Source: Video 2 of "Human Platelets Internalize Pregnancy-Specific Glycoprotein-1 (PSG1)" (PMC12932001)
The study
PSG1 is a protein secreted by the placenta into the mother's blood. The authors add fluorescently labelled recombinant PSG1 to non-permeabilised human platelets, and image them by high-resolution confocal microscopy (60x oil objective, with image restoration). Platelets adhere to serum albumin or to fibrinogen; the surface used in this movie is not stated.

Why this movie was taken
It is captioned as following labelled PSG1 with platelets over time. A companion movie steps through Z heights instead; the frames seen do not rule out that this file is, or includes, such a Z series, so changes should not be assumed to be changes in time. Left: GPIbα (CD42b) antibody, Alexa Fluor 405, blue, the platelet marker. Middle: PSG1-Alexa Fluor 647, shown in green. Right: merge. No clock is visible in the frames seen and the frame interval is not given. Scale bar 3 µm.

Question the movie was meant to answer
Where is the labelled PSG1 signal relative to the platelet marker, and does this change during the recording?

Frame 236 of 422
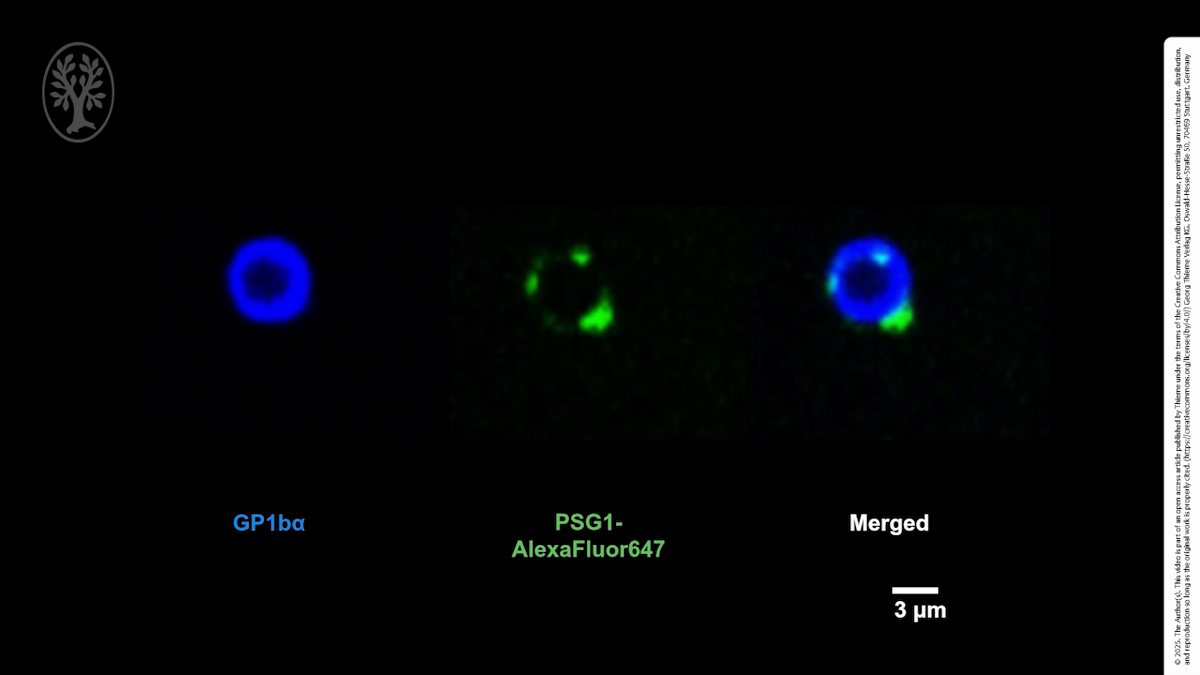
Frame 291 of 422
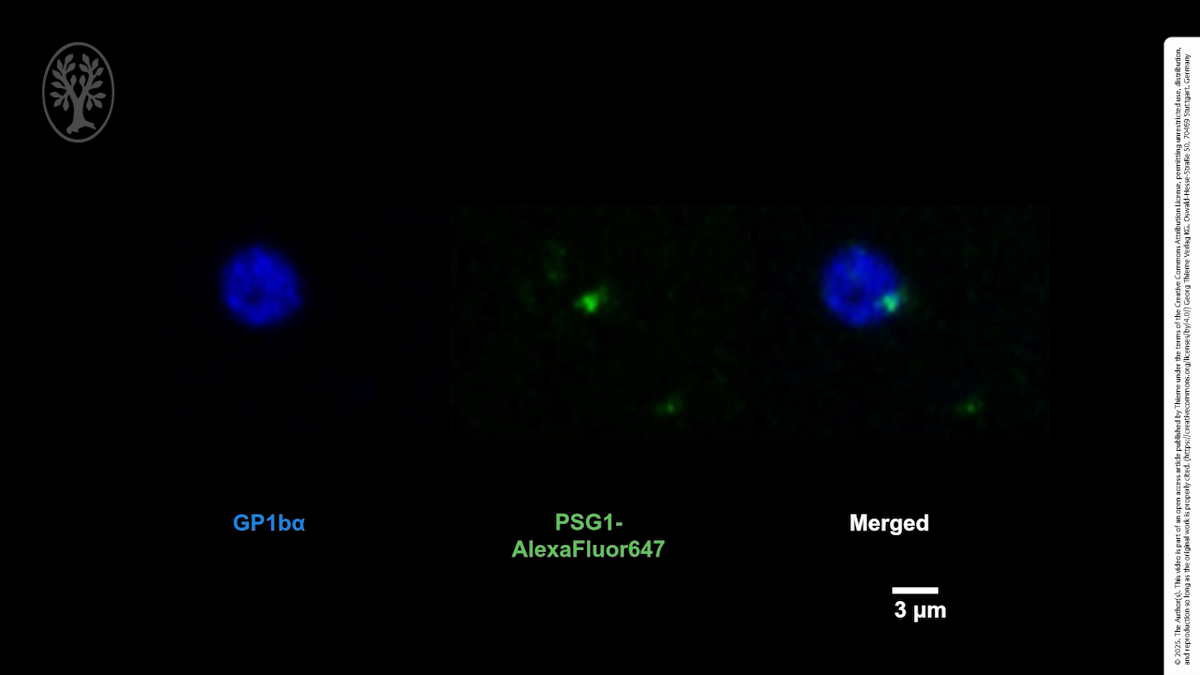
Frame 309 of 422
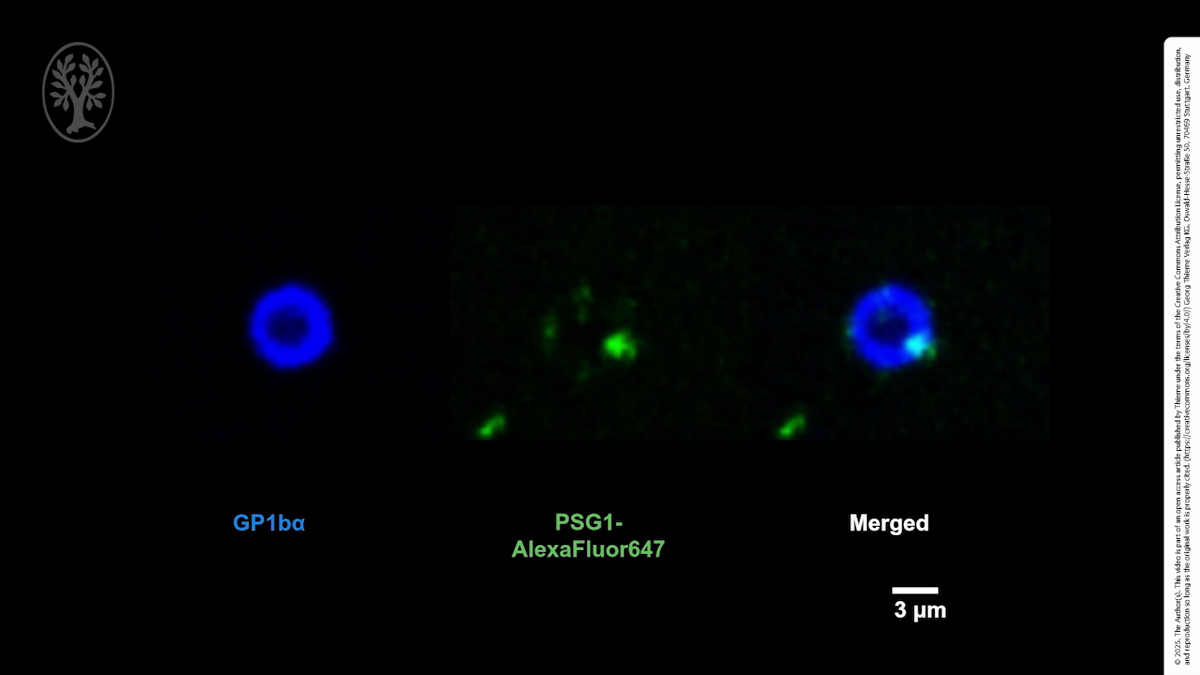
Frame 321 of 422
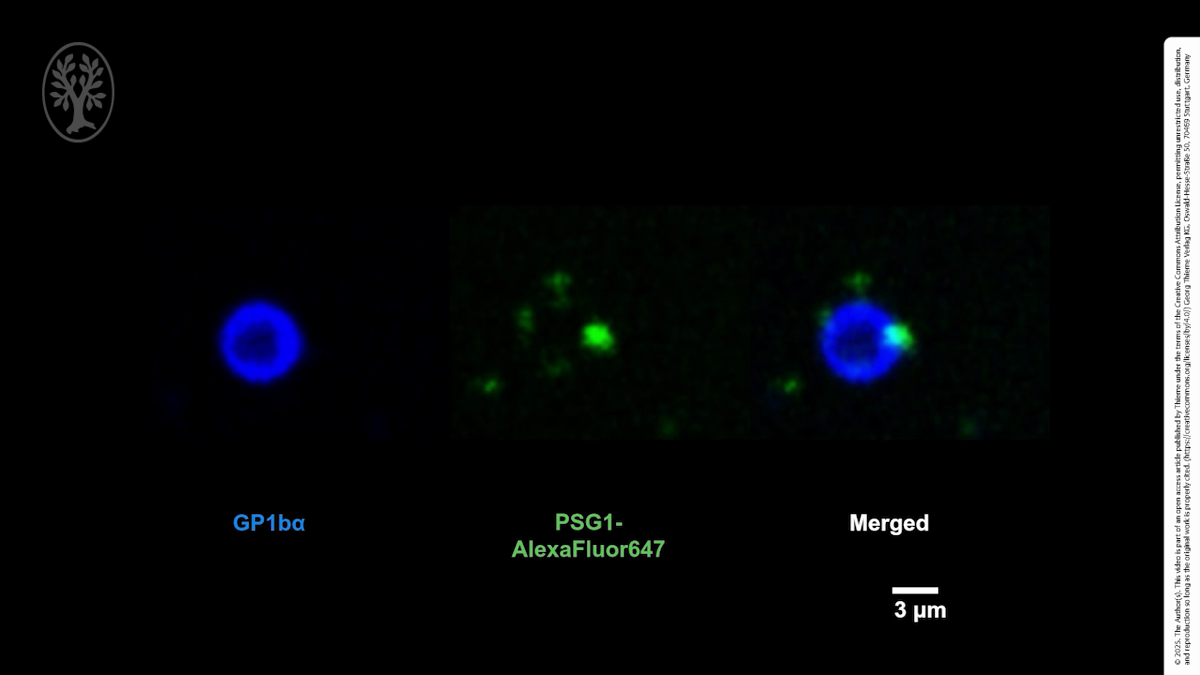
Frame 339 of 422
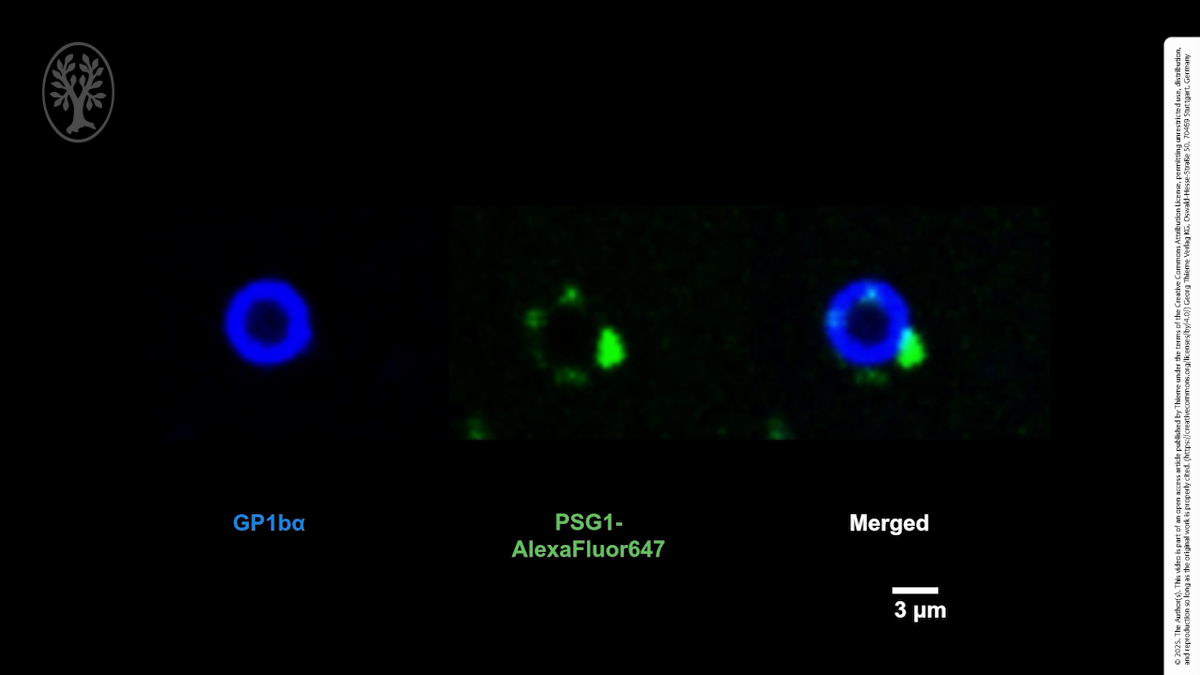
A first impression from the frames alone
One PSG1 site outgrows all others without matching GPIbα enrichment. Seen: several rim foci are of comparable strength at 169-193. From 229 one site becomes a wedge-shaped patch. It shrinks at 253-291, returns by 309 and stays much the brightest site to the end. GPIbα shows no comparable bright spot there, only a slight bulge in some frames, so this is not simply more membrane or GPIbα under the patch. Inference: PSG1 could be nucleating a cluster of another receptor. αIIbβ3 is reported from earlier work to bind PSG1 but is not labelled here. The patch could also be PSG1 self-association, or a captured PSG1-rich particle. A tilt that brings an existing patch into the plane remains possible.

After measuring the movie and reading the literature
A bright PSG1 patch that comes and goes
On the one platelet filmed, one spot of labelled pregnancy protein PSG1 goes within seconds from about as bright as its neighbours to about four times brighter, but the film is a thin slice through a moving cell, so it cannot tell whether the spot grew there, stuck on from the medium, or was carried into view.

What is missing first: the decisive tests (whole-cell stacks over time, a membrane dye, an alphaIIb-beta3 label or blockade, a labelled control protein) do not exist here, and all numbers come from one platelet in one movie. The explanation ranked first failed to gain support from two indirect tests.

The movie follows one GPIb-alpha-labelled platelet with labelled PSG1. Its 70 acquisitions match the paper's f1-f70 at 15-100 s: a time series, probably on fibrinogen, of a single confocal plane. The platelet drifts and its section changes from a hollow ring to a smaller filled disc, as if the plane moves between the middle and a pole of a rounded cell.

The dominant patch is real. The brightest sector is about 1.3 times the next at f28-32 and about 4.3 times in f56-70. It appears at f37, file frame 219, and nearly triples from f36 to f40 while the rest of the rim rises by about a quarter. With ring appearance matched, patch/rest is higher in 24 of 24 later frames than in all 4 earlier ones, so focus alone is not the cause.

"Outgrows" is not established. The patch loses more than half its signal from f40 to f43, dips further, triples in one step at f48-49 (no non-patch focus did so in 56 steps), and is flat though clipped in the last 15 acquisitions. Its first jump is less special: 3 of 56 ordinary steps are as large. Fast two-way change suits a patch carried through the slice. Against that, patch and other foci rotate together only weakly, the patch does not clearly move inward near the pole, and its azimuth is fairly stable.

The GPIb-alpha claim needs narrowing. No blue spot matches, but the blue rim is at its display ceiling. The outline bulges at the patch in 16 of 26 frames against 2.6 expected, and 0 of 9 earlier at that angle. So extra membrane or an attached body under the patch is not excluded.

PSG1-bright free particles, faint in the GPIb-alpha channel, pass in f47-60. None bright enough was found before onset by a search that detects the later ones. Capture remains a rival without a witnessed arrival. Receptor clustering is possible because PSG1 binds alphaIIb-beta3.

Fig. 1Ci already prints the patch at f41, f55 and f70, and Civ plots the total rise; neither text nor plot discusses the patch. Panels A-B and Video 1 are Z data and cannot test growth.

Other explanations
1) About 30%: capture of a PSG1-rich particle (aggregate or vesicle) at about f37. For: such particles occur in the medium; onset within one acquisition; outline bulge absent earlier at that angle. Against: no arrival seen. A search of f1-46 found only three weak blobs (f25, f27, f31, smoothed maximum 14-17) at the low threshold and none at the higher one, while the same search finds particles up to 223 in f47-60; arrival from above or outside the field would be missed. Sequential-channel motion makes the patch's radial position unreliable (scatter 6 px). 2) About 20%: true local accumulation, by alphaIIb-beta3 or other receptor clustering or PSG1 self-association. For: PSG1 binds alphaIIb-beta3 (PMC3585349); ring-matched patch/rest about doubles (24 of 24 vs 4 of 4). Against: more than half is lost in about 4 s (131 to 53, f40-43) then returns; flat, though clipped, at the end. Receptor label, blockade, membrane dye and control protein are all missing. 3) About 5%: protein cap on a ballooned procoagulant platelet. For: round section, one dominant site. Against: strong GPIb-alpha, whereas PMC7062866 says GPIb-alpha shedding accompanies phosphatidylserine exposure and fibrinogen does not induce balloons; no marker.

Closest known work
Nearest: PMC12932001 (opened, the source) pictures this same patch without analysing it. Left as new: only the description of its sudden onset, reversal, outline bulge and the free particles, in one cell. PMC3585349 (passages read): PSG1 binds alphaIIb-beta3 and inhibits fibrinogen binding; bulk assays and fixed spread cells, no live single-cell patch in the passages read. PMC4638362 (passages read): syncytiotrophoblast vesicles associate with platelets within seconds and are internalised by 1 h; same idea as particle capture, but vesicles, flow cytometry and EM rather than labelled PSG1. PMC7062866 (passages read): balloon platelets; cites protein caps (Abaeva 2013, PMC3795260, not in the open collection; Podoplelova 2016, title only). PMC7765091 (passages read): cites the same cap papers. PMC5347898 (abstract opening only, not opened): GPVI clusters on collagen, a different receptor.

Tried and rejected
Z-series reading: rejected. Pure defocus as sole cause: rejected by ring-matched frames, 24 of 24 vs 4 of 4. Steady growth: not seen in f56-70, but clipping limits the test. Green bleed into blue as cause of the bulge: unlikely, particles with green up to 240 have at most 38 in blue. Tilt test by rotation: inconclusive, r=0.29. Tilt test by inward movement near the pole: not supported. Incoming particle before f37: not found, with later particles as positive control. One-step jumps as proof of an event: weakened, 3 of 56 non-patch steps reach x1.88. Background as height clue: not relied on. Patch radial position vs blue edge: inconclusive; in some frames green as a whole is shifted from blue. First polar analysis failed on an array error, rerun as a check.

